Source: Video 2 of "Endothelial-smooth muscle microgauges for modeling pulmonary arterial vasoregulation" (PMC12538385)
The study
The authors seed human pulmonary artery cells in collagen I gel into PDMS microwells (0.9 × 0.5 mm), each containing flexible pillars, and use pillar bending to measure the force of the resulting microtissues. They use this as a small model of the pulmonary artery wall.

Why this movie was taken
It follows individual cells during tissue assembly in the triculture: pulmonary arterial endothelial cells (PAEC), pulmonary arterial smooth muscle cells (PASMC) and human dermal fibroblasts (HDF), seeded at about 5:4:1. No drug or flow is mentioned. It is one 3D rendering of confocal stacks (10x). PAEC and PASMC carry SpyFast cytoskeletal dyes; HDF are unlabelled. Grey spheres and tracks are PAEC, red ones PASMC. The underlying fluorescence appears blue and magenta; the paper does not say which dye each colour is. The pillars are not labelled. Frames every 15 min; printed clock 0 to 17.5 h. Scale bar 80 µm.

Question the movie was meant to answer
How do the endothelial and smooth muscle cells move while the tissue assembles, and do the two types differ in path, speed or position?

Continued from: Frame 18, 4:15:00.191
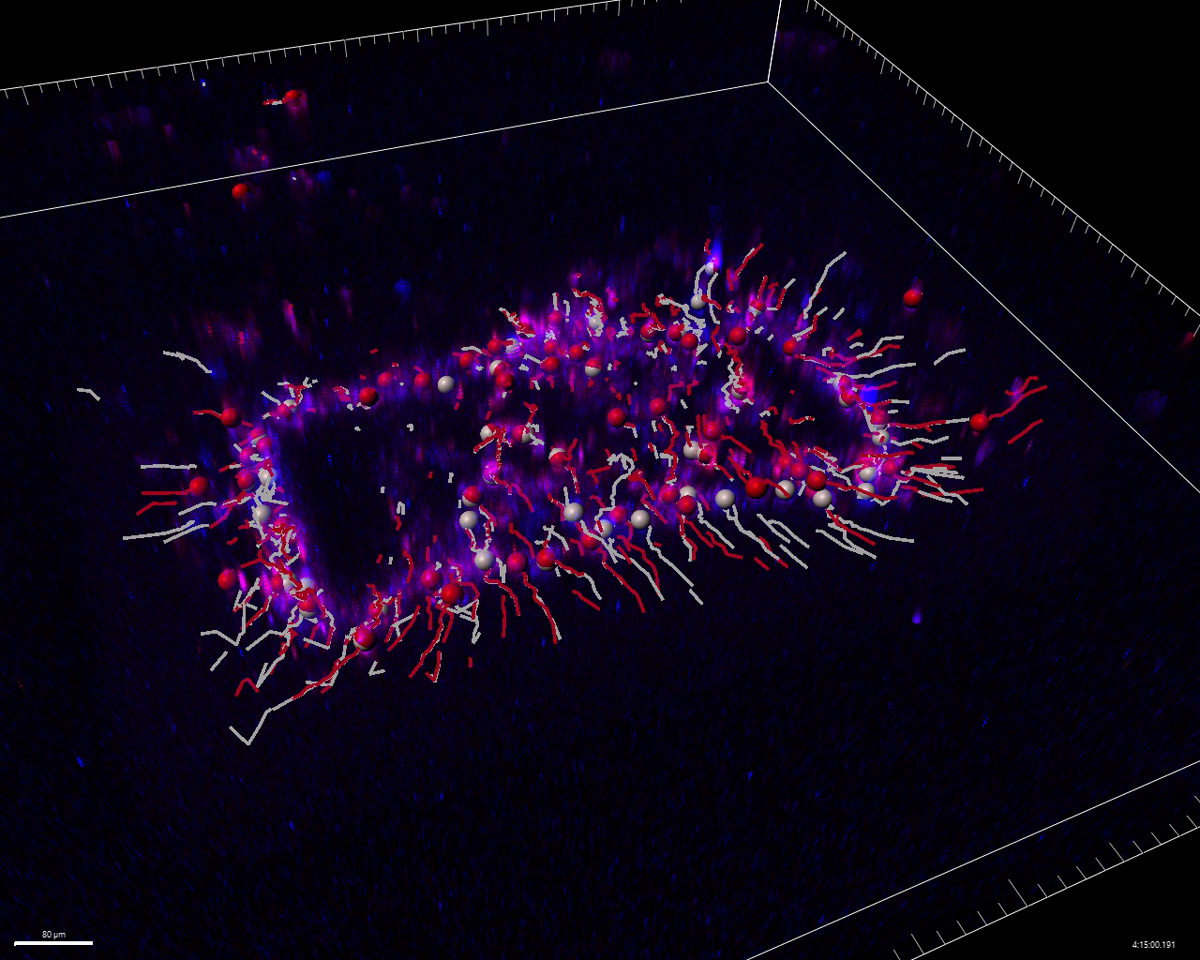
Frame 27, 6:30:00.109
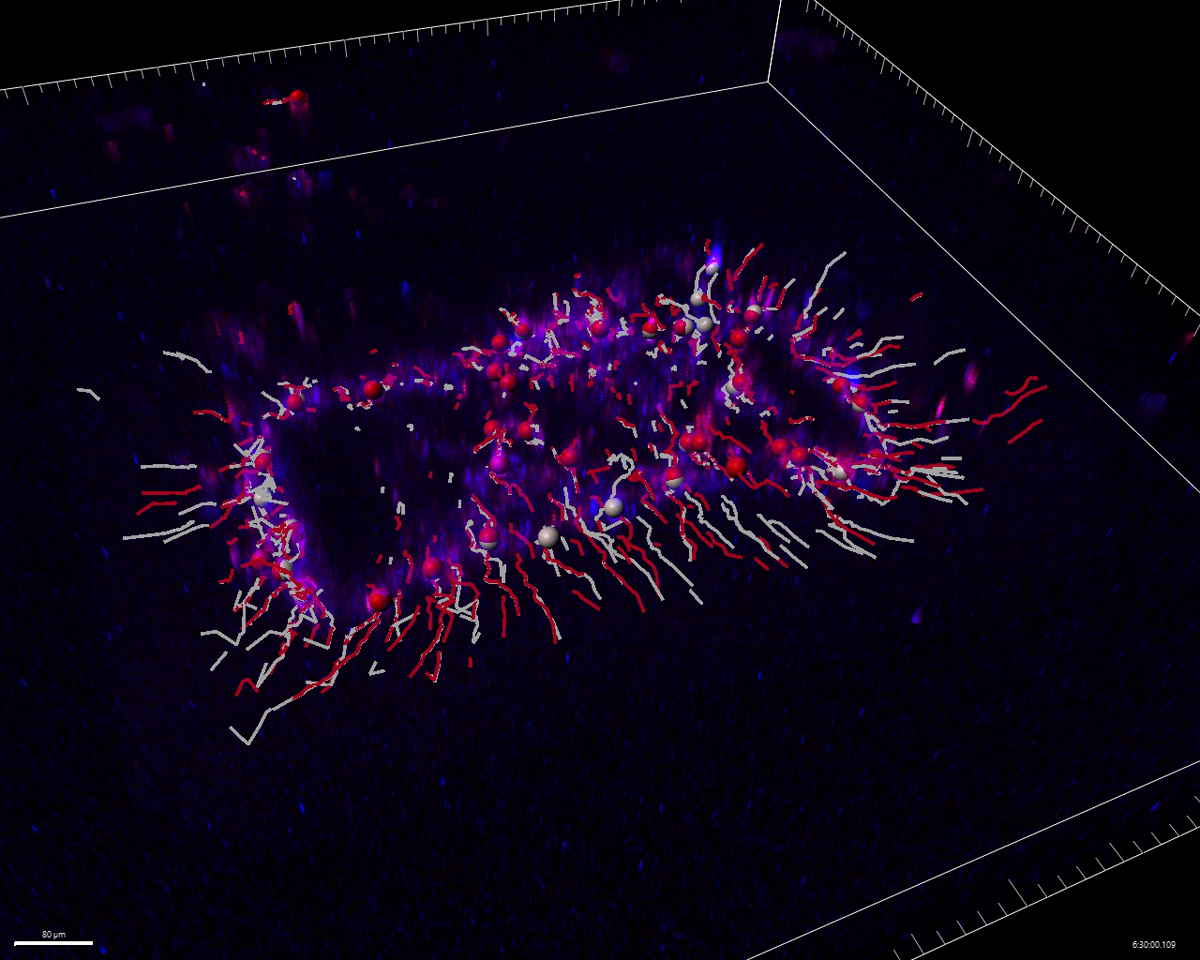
The microtissue is still compacting at about its earlier pace, but the movement is now strongly one-sided. On the near margin a PAEC moves inward by about 20 to 25 µm over 135 minutes and its PASMC neighbour by about 20 µm before its marker is lost. A PASMC nearer the smaller gap covers about 30 µm, partly toward the large gap. Tracked cells on the far margin and between the gaps shift only about 5 to 8 µm, and the far margin stops closing and starts to edge outward near both gaps.

Labelled cells along the large gap's outer rim, nearly still before, slide about 10 to 15 µm toward the far side after about 5:15. They share the near side's direction, so the tissue is probably beginning to shift or rise up the pillars while it narrows; this oblique view cannot separate the two.

The corner PASMC covers about 40 µm without slowing further, so my suggestion that denser matrix was braking it is not supported. Crawling along the rim and towing both remain possible.

Both gaps persist, consistent with pillar anchorage. PASMC markers now outnumber PAEC markers, but many of both have vanished, and on the near margin a PAEC marker replaces a PASMC marker almost in place. That imbalance therefore cannot show sorting; surviving neighbours still move alike.

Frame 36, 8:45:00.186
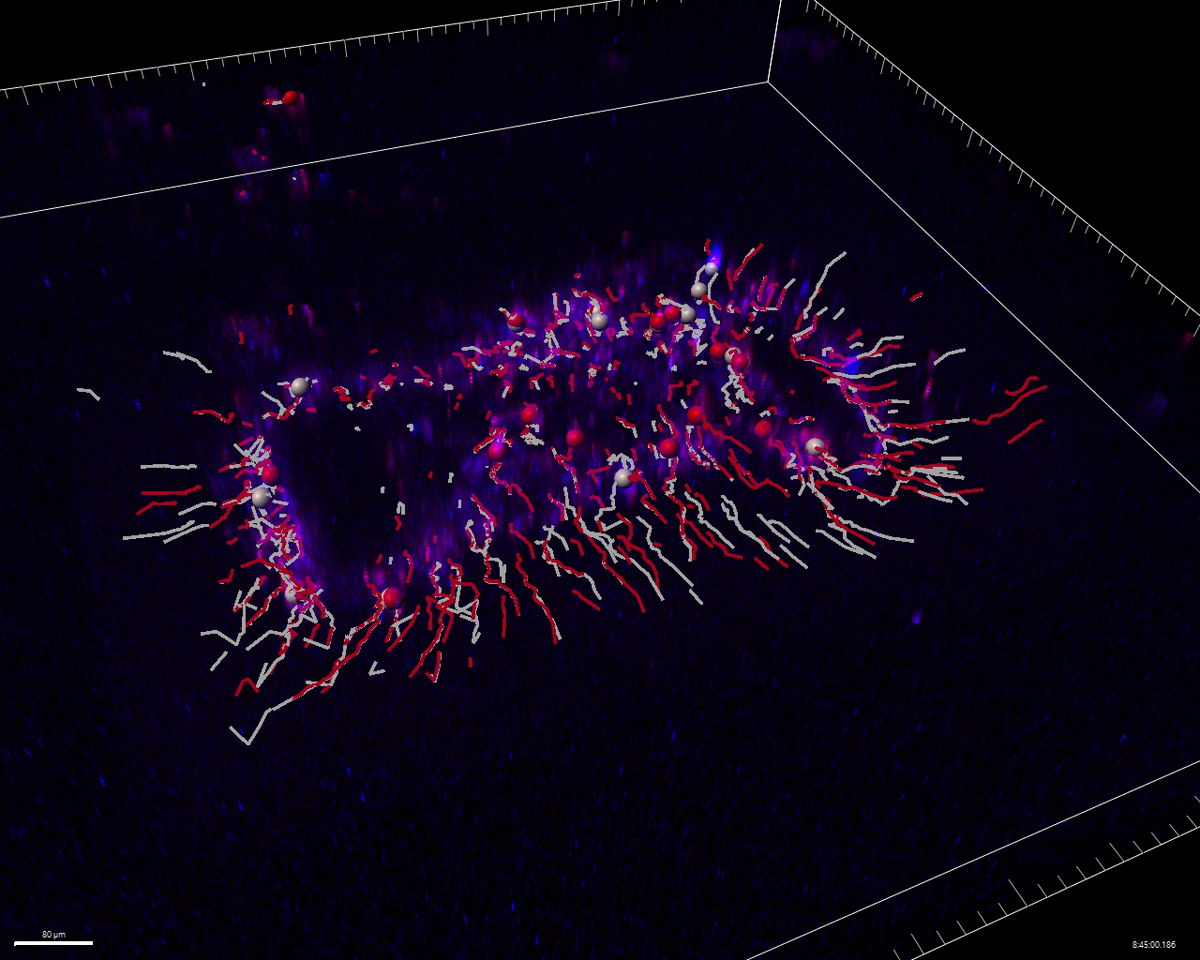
The microtissue is narrowing and, at the same time, shifting as a whole. Over 135 minutes a near-side PAEC advances about 30 µm, mostly before the last half hour, and a PAEC by the smaller gap about 35 µm. Nearby PASMC cover about 25 to 35 µm, and PASMC deeper between the gaps about 15 to 20 µm. The far margin now moves in the same direction, about 10 to 15 µm away from the core, and labelled cells beside the large gap follow by about 10 µm, whereas fluorescence outside the tissue stays put, so this is not stage drift.

The near side still outruns the far side, so the tissue between the gaps keeps contracting, and its near edge bows inward between the two anchored ends, as a waist does in tissue held by pillars. The common part is probably the tissue rising along the pillars, seen obliquely; in other pillar microtissues compaction leaves the tissue spanning the pillar tops [PMC9911700]. A sideways shift cannot be excluded here.

The corner PASMC turns away from the core but keeps moving, about 20 µm toward the far side by 8:00 like the tissue around it, before its marker jumps and its identity becomes uncertain.

Both gaps persist. Far fewer markers remain, and PAEC and PASMC markers swap or overlap at several sites. The survivors remain mixed, without a clear type difference.

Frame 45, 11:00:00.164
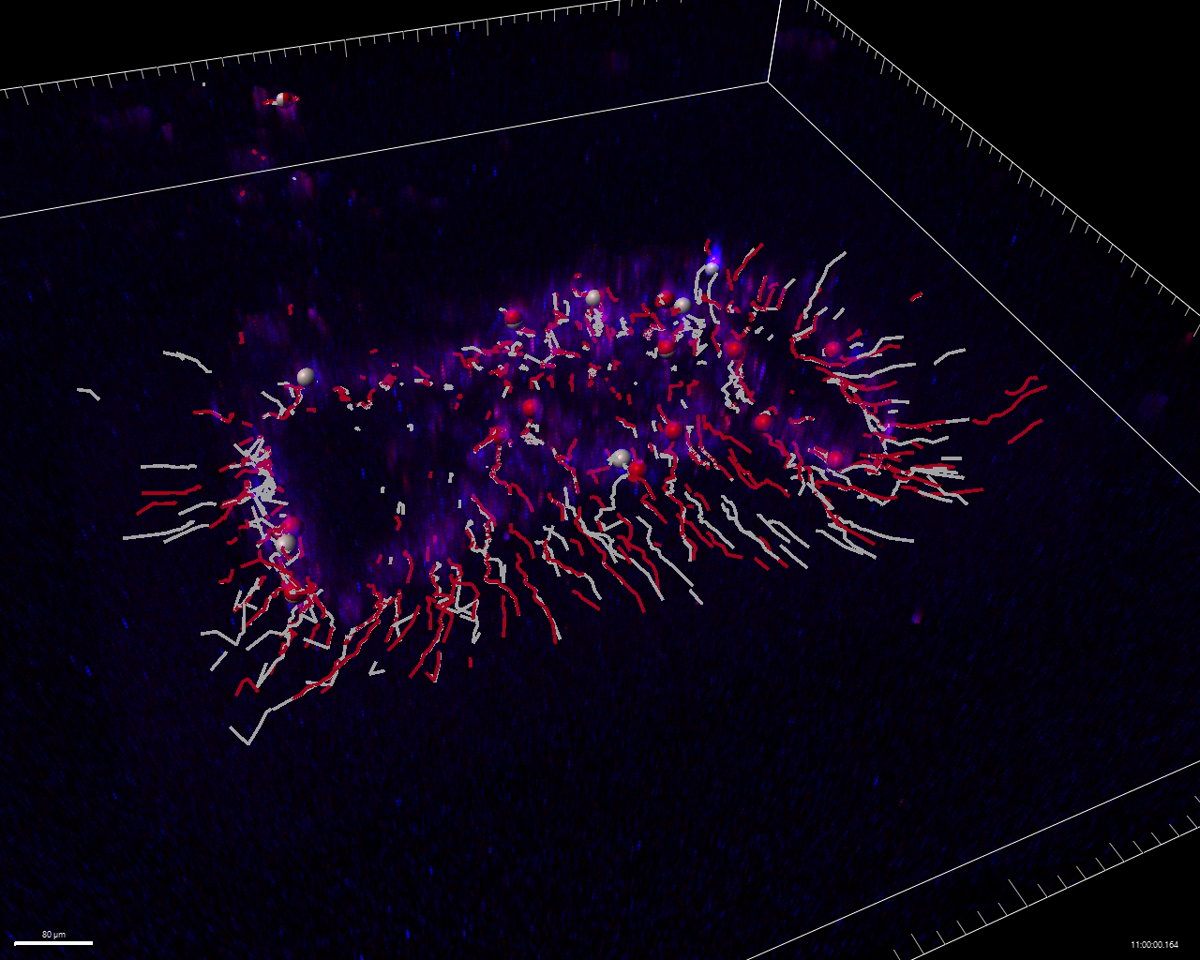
The near side of the microtissue slows after its long advance, while the tissue still shifts as a unit. A PAEC at the near edge and a PASMC in the core beside it each travel about 15 to 20 µm, nearly all before 10:15, then almost stop. The PASMC joining that PAEC barely moves afterwards, and PASMC beside both gaps shift only about 6 µm. Stiffer collagen and pillar resistance probably limit further narrowing, but pillar bending is not visible here, so the slowdown does not show that tension has levelled off.

Several far-margin PAEC also shift about 10 to 20 µm, one with an early jump, away from the core rather than into it. Fluorescence of the far rim, the core and the smaller gap's surroundings moves about 5 to 10 µm in that same direction, while the distant PASMC outside does not. The tissue is therefore probably still rising along the pillars, with some extra narrowing from the near side.

A PAEC marker appears to run along the large gap's outer rim, but a PASMC marker then takes its place, so this is not reliable crawling. The few surviving PAEC and PASMC remain mixed.

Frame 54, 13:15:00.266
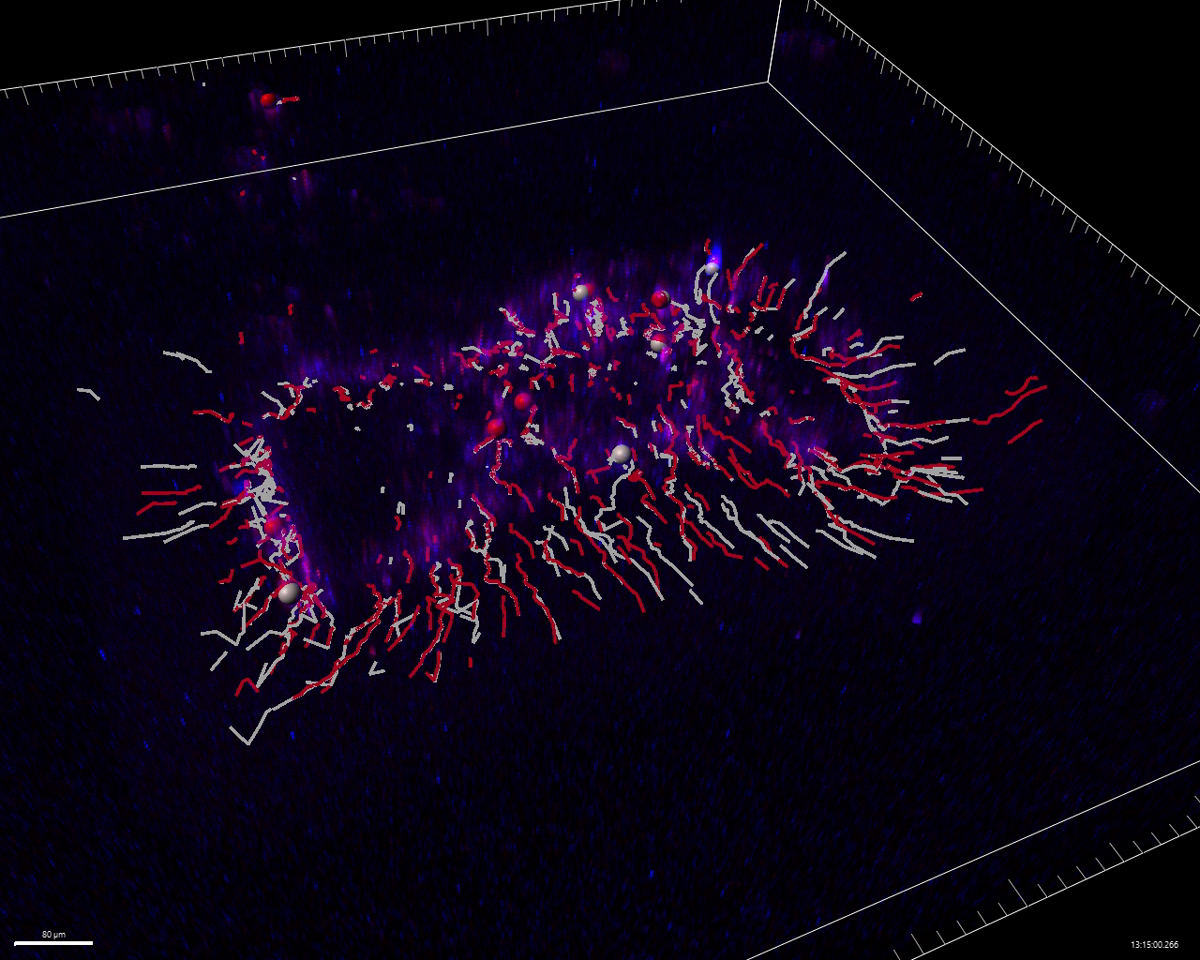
The middle of the microtissue has nearly stopped narrowing, but the end around the smaller gap is still being drawn in. Over 135 minutes the near-edge PAEC between the gaps wavers and ends only about 4 µm farther in, and a core PASMC stays almost still until the last 45 minutes, then shifts roughly 10 µm along the tissue toward the large gap. At the smaller gap, by contrast, the brightest labelled cells at the near corner retract about 20 to 35 µm toward the core, although fading of the outermost cells could exaggerate this. Cells there are probably still pulling in the slack around the probable pillar after the waist has tightened.

Other motion is small. A far-margin PAEC creeps about 13 µm away from the core, continuing the tissue's common shift, and a PASMC marker on the large gap's outer rim steps about 15 to 20 µm outward around 12:00 to 12:30, then holds. Local crawling or reassigned overlapping cells could explain the latter.

Labelled cells form a thin, elongated streak along the gap's outer rim, perhaps aligned with tension around the probable pillar.

All markers around the smaller gap are lost, and several survivors alternate between PAEC and PASMC, so the types can no longer be compared reliably.

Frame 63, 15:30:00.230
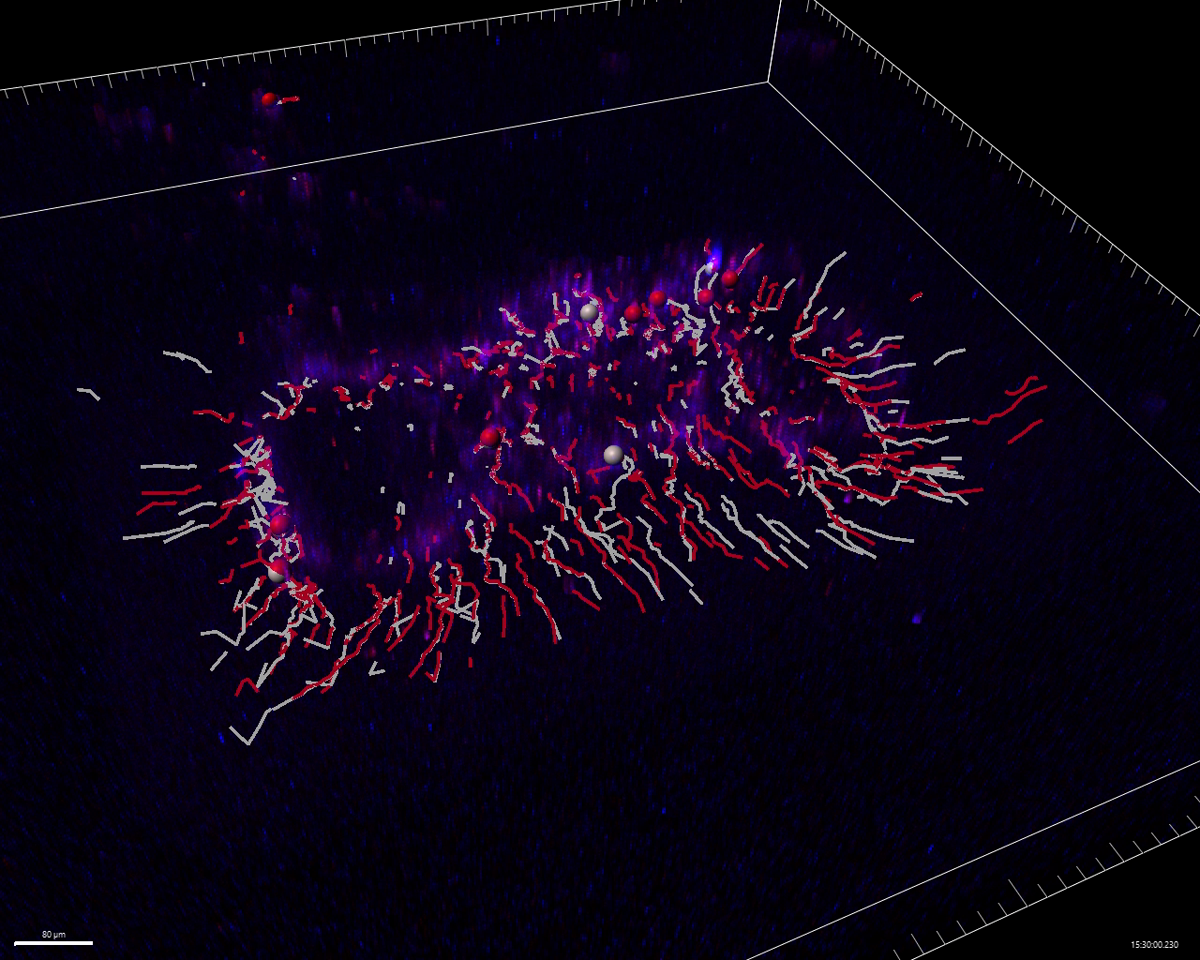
The microtissue changes little between the gaps, while its ends keep adjusting. The near-edge PAEC creeps about 9 µm toward the large gap. A core PASMC moves about 13 µm toward the gap and near margin, nearly all before 14:45, then almost stops. Neither heads farther into the core, and both gaps persist.

The near corner of the large gap's rim is less settled. Its labelled streak shortens and dims while a marker drifts about 20 to 25 µm along the rim, away from that corner. Fluorescence of the whole corner moves about 20 µm the same way, so the marker is probably carried by retracting tissue more than crawling by itself, and the streak was not a stable sign of tension alignment. Around the smaller gap the near rim moves about 10 µm farther in and the far rim a similar distance outward, as expected if that end is still shifting or rising as a unit.

A nearly still waist does not mean that force has levelled off: in a companion top-view recording of the same kind of tissue, one pillar still bends inward at these hours.

The corner marker switches between PAEC and PASMC, as does one on the far margin. Even the isolated PASMC outside appears to switch briefly, so dye crosstalk may add to cell overlap. The growing PASMC majority on the far margin therefore cannot show sorting.

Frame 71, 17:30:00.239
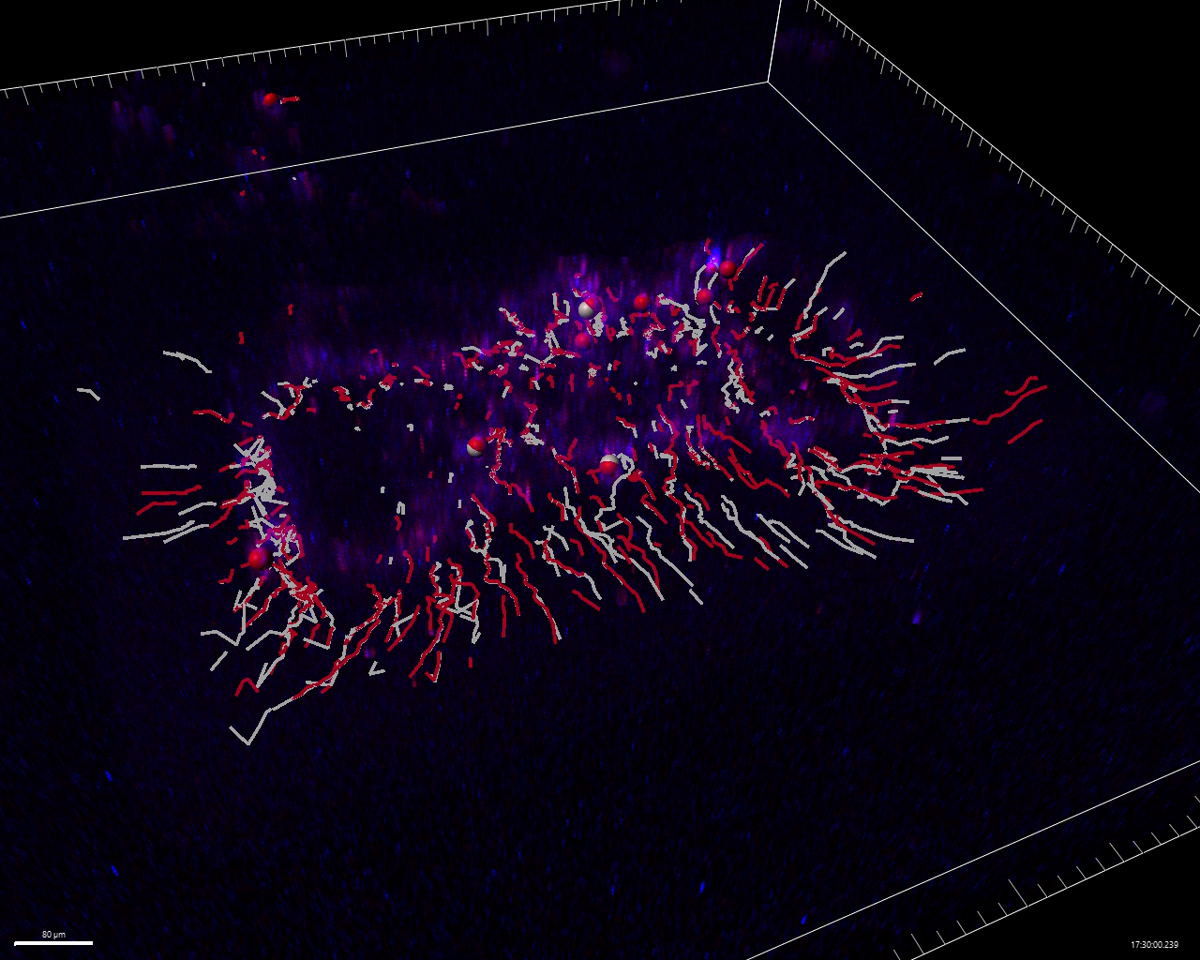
The microtissue ends the recording with little further narrowing and only local rearrangement. The core PASMC moves about 20 µm toward the large gap by 16:30, then stays put. The near-edge PAEC barely shifts until PAEC and PASMC markers coincide there at the end, so its last small step may be reassignment. The near side holds its position, while the far margin beside both gaps drifts about 10 µm farther from the core, the last of the tissue's common shift. Both gaps persist, as expected around probable pillars.

The large gap's outer rim remains restless: a PASMC there holds still until about 16:45, then moves some 20 µm outward. Crawling, local slackening or switched detections could explain one such marker.

Over the whole movie, PAEC and PASMC share early, fast inward travel that slows within hours, probably mostly towing by contracting collagen, followed by further narrowing combined with a shift of the whole tissue, probably a rise along the pillars. Neither path, speed nor position reliably separates the types. With few, often overlapping markers left, late sorting remains unresolved. Pillar force is not measured here, so the slow end does not show a force plateau; in a companion tissue one pillar is still bending inward at this time.

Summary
Endothelial cells, smooth muscle cells and unlabelled fibroblasts build a microtissue in collagen around pillars. In comparable gels, cells grip fibrils through integrins and pull with actomyosin, so the matrix compacts and carries cells with it. Here PAEC and PASMC start intermingled in a loose mass. In the first 15 minutes, edge cells move inward by roughly 15 to 30 µm, and by 0:30 scattered cells outside the dense mass follow, probably towed through continuous collagen. Movement slows from about 1:00, soonest beside the large gap, which is probably a pillar site. From 2:45 to 10:15 the near side keeps advancing and a waist forms between the gaps. The far margin closes only until about 4:15 to 5:30; by 8:45 it moves outward and the core and rims shift the same way, while fluorescence outside the tissue stays put. The tissue is therefore probably rising along the pillars, or shifting, while it narrows. After about 11:00 the waist is nearly still, but the ends keep adjusting. By then fluorescence has dimmed and few tracked cells remain. A quiet outline is not a force plateau: in a companion recording one pillar still bends inward to the end.

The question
The movie answers this partly. Movement during assembly is answered best: both types take broadly parallel inward paths, fast at 0:00 to 1:00 and slower by 1:45 to 4:15. In the first 15 minutes, near-side PAEC and PASMC move a median of about 19 and 15 µm and core cells about 5 and 8 µm, so I see no reliable type difference in path or speed; position in the tissue matters more. Both types stay mixed in the early frames, with no layering. Later sorting is unresolved: at 11:00 and 17:30 few markers survive, and some switch or overlap. Small differences could be missed, because few markers of each type could be compared, in an oblique projection.

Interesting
First, scattered PAEC and PASMC outside the dense mass move inward at 0:15 to 0:30, which suggests long-range coupling through collagen. I am fairly confident about the motion, moderately about towing. Embedded beads or collagen reflection imaging would show whether matrix moves with cells; blebbistatin should stop both if actomyosin drives it.

Second, motion looks one-sided from 2:45 to 10:15, and from about 5:15 the whole tissue begins to share the near side's direction. A companion top view of another recording of such tissue narrows from both sides without a sideways shift and later leaves the focal slice, so narrowing plus a rise along the pillars is the likeliest reading. I am confident of the shared shift, moderately of the rise. Side-view reconstructions, pillar-deflection maps and replicate wells would test it.

Third, one corner marker, read as PAEC then PASMC, travels along the large gap's rim until about 6:30 while nearby outliers nearly stop, then moves with the tissue around it. It might crawl along aligned fibres, but this is one cell of uncertain identity, so confidence is low. Sparse, stable nuclear labels distinct for each type, with collagen and bead imaging, would separate crawling from towing.

